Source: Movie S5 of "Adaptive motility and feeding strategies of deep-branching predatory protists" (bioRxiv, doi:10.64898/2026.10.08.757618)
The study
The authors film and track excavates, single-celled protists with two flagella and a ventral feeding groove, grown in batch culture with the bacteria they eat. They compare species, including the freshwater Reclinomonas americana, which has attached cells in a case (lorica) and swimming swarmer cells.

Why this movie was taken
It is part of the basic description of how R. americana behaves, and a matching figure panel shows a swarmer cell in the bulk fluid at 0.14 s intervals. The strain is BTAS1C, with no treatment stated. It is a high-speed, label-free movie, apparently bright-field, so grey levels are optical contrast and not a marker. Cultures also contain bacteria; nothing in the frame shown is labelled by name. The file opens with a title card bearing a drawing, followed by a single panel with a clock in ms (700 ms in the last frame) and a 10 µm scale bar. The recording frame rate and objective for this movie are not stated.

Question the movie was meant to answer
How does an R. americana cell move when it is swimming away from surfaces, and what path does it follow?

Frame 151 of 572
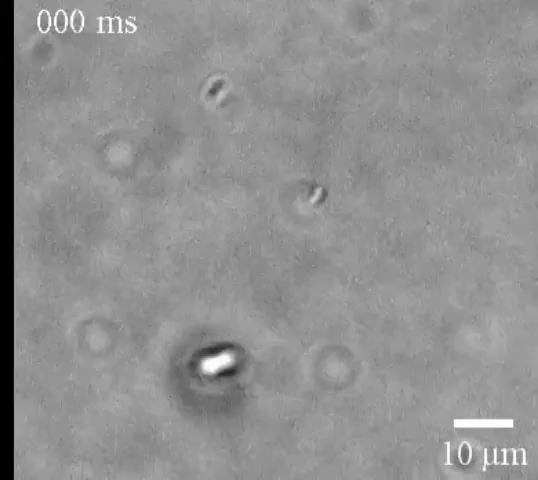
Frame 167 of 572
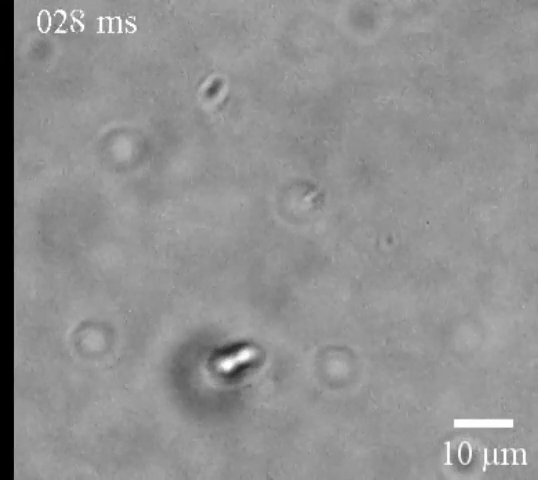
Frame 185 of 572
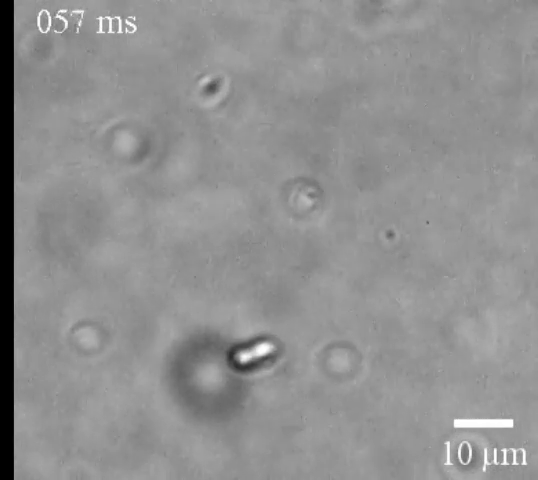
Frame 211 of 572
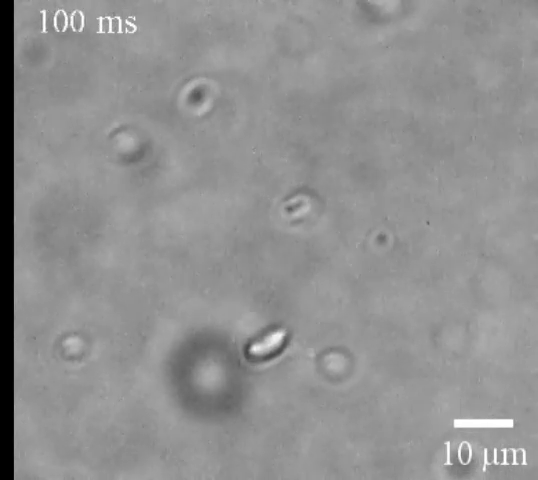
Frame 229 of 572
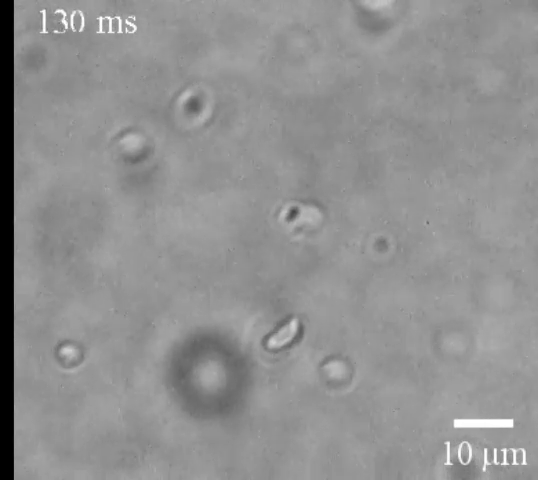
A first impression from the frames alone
The body carries two motor rhythms: rocking near 49 Hz and forward surges near 67 Hz. Seen across the notes: the long axis rocks 10-20 degrees about every 20-21 ms from the first frames to the last (e.g. flat at 647, 667 and 689 ms). The advance stalls or slips about every 15 ms (e.g. 68, 82, 97, 111, 127 ms and 645, 660, 675, 688 ms). A process at the leading end recurs with the rocking, not with the surges. Inference: the anterior flagellum rocks the body, and a faster, unresolved posterior flagellum drives many surges. Without inertia, body motion could then report both beats even when the flagella are invisible. Slow body roll would not easily explain the roughly 18 Hz gap, because any roll here takes hundreds of milliseconds. A single flagellum with a complex stroke is less likely but not excluded.

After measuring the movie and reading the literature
Swimming cell's body wobbles at two rhythms
The body of the one swimming Reclinomonas filmed carries two independent rhythms, near 49 and 67 beats per second, probably from its two flagella, although the flagellum behind the faster rhythm was not seen.

Reclinomonas swims with an anterior flagellum in front and a vaned posterior one in the ventral groove. The reader claimed that the body of the one filmed swarmer reports two beats. What is missing comes first: there is one swarmer, and the flagellum behind the faster rhythm was not seen.

The two rhythms are real in 1 of 1 swarmer and 3 of 3 thirds of the movie. With the clock read in each frame, registration gives forward displacement at 67.3 Hz (0.30 um) and sideways motion and angle at 48.9 Hz (0.43 um; 4.8 degrees), 16-19 times the floor, with steady phases not locked 3:4. Neighbours show neither at comparable strength, and a synthetic body without the 67 Hz band returns nothing there. The division of labour is less firm. Each rhythm also appears in the other direction, and a centroid tracker finds forward 67 Hz weaker than forward 50 Hz.

What drives them? A dark process ahead of the swarmer recurs at 48-48.5 Hz without a 67 Hz line and sweeps backward along the side, so 49 Hz is probably the anterior flagellum; one earlier stretch gave 57 Hz instead. A wobble near 18 Hz could turn 49 into 67 Hz, and a weak 17-19 Hz line exists. Against it, forward 18 Hz is five times weaker than forward 67 Hz, and the interior changes mainly at 2.5-5 Hz. The posterior flagellum as the 67 Hz source is an inference by elimination.

In Movie S4, 4 of 4 loricate cells show two frequencies in different places: body and anterior sweep at 49.5-59.5 Hz, groove at 38.5-50 Hz. The first set averages 52.9 Hz, matching the paper's 53 Hz. One body clearly moves at both rates. Unequal beats were thus the rule in the cells counted, but the groove beat is the slower in all four. Either the order reverses in this swarmer, or the assignment is swapped. I favour the first, at modest odds.

The paper's Fig. 2 and the passages read give one loricate frequency and call the flagella heterodynamic; I found no swarmer beat and no posterior frequency for Reclinomonas. Zoospores already show 70 Hz in front and 120 Hz behind. The closest work on feeding Reclinomonas could not be opened. What remains is a real but modest new case: one swimming cell whose body carries two rhythms, and a gear-change idea that several swarmers filmed with the groove in view would test.

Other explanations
(1) Codec, clock or tracker artefact: against, neighbours lack it, true clock times, two trackers, notched synthetic; 2%. (2) One 49 Hz flagellum plus roll or precession near 18 Hz: for, a 17-19 Hz line exists (sideways 0.154 um, close to the 0.192 um at 69.5 Hz; angle 1.4 deg; about 5.6x floor); against, forward 17-20 Hz is five times weaker than forward 67 Hz (0.058 vs 0.297 um), and the interior changes mainly at 2.5-5 Hz (that window is 0.4 s, and registration may hide some wobble); 8%. (3) Complex stroke or second mode of one flagellum: ratio 1.38 is not a harmonic, but not excluded; 5%. (4) Two flagella, swapped (anterior 67, posterior 49): for, 4 of 4 loricate cells have the faster beat anterior; against, the leading process at 48-48.5 Hz in 1 swarmer, faint and not traced to its base; 20%.

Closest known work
Nearest opened: PMC9068220, Phytophthora zoospores, anterior about 70 Hz and posterior about 120 Hz, from kymographs of the flagella. Same: unequal beats, faster posterior. Different: organism, and not read from body motion. What is left as new: two unlocked lines in the body motion of one R. americana swarmer, and groove-beat values in four loricate cells. PMC13128348 (opened): excavate-like predators; simulated vaned flagellum gives an oscillating path; the two flagella of one species beat at similar, correlated rates. PMC12423646 (opened): review; no R. americana frequency in the passages read. PMC11145212, Suzuki-Tellier 2024: could not be opened; cited by the source for the anterior beat, and may list both beats in feeding cells. PMC7617974, PMC3973360, PMC11098555: seen in searches, not opened.

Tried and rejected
First segmentation tracker jumped to a bacterium near frame 380. Absolute body angle from moments unreliable; only fast angle changes used. Locating 67 Hz on a flagellum in the swarmer failed. 18 Hz spin tested through interior appearance. J. libera angle spectrum too noisy. Movie S4 used every second file frame (mean about 300 per s by its clock); cell D also has a small 59.5 Hz line, the frequency of neighbour C, unexplained; cell A's groove line has no clear harmonic. Missing tests: more swarmers, raw 1000 fps data, posterior flagellum traced.

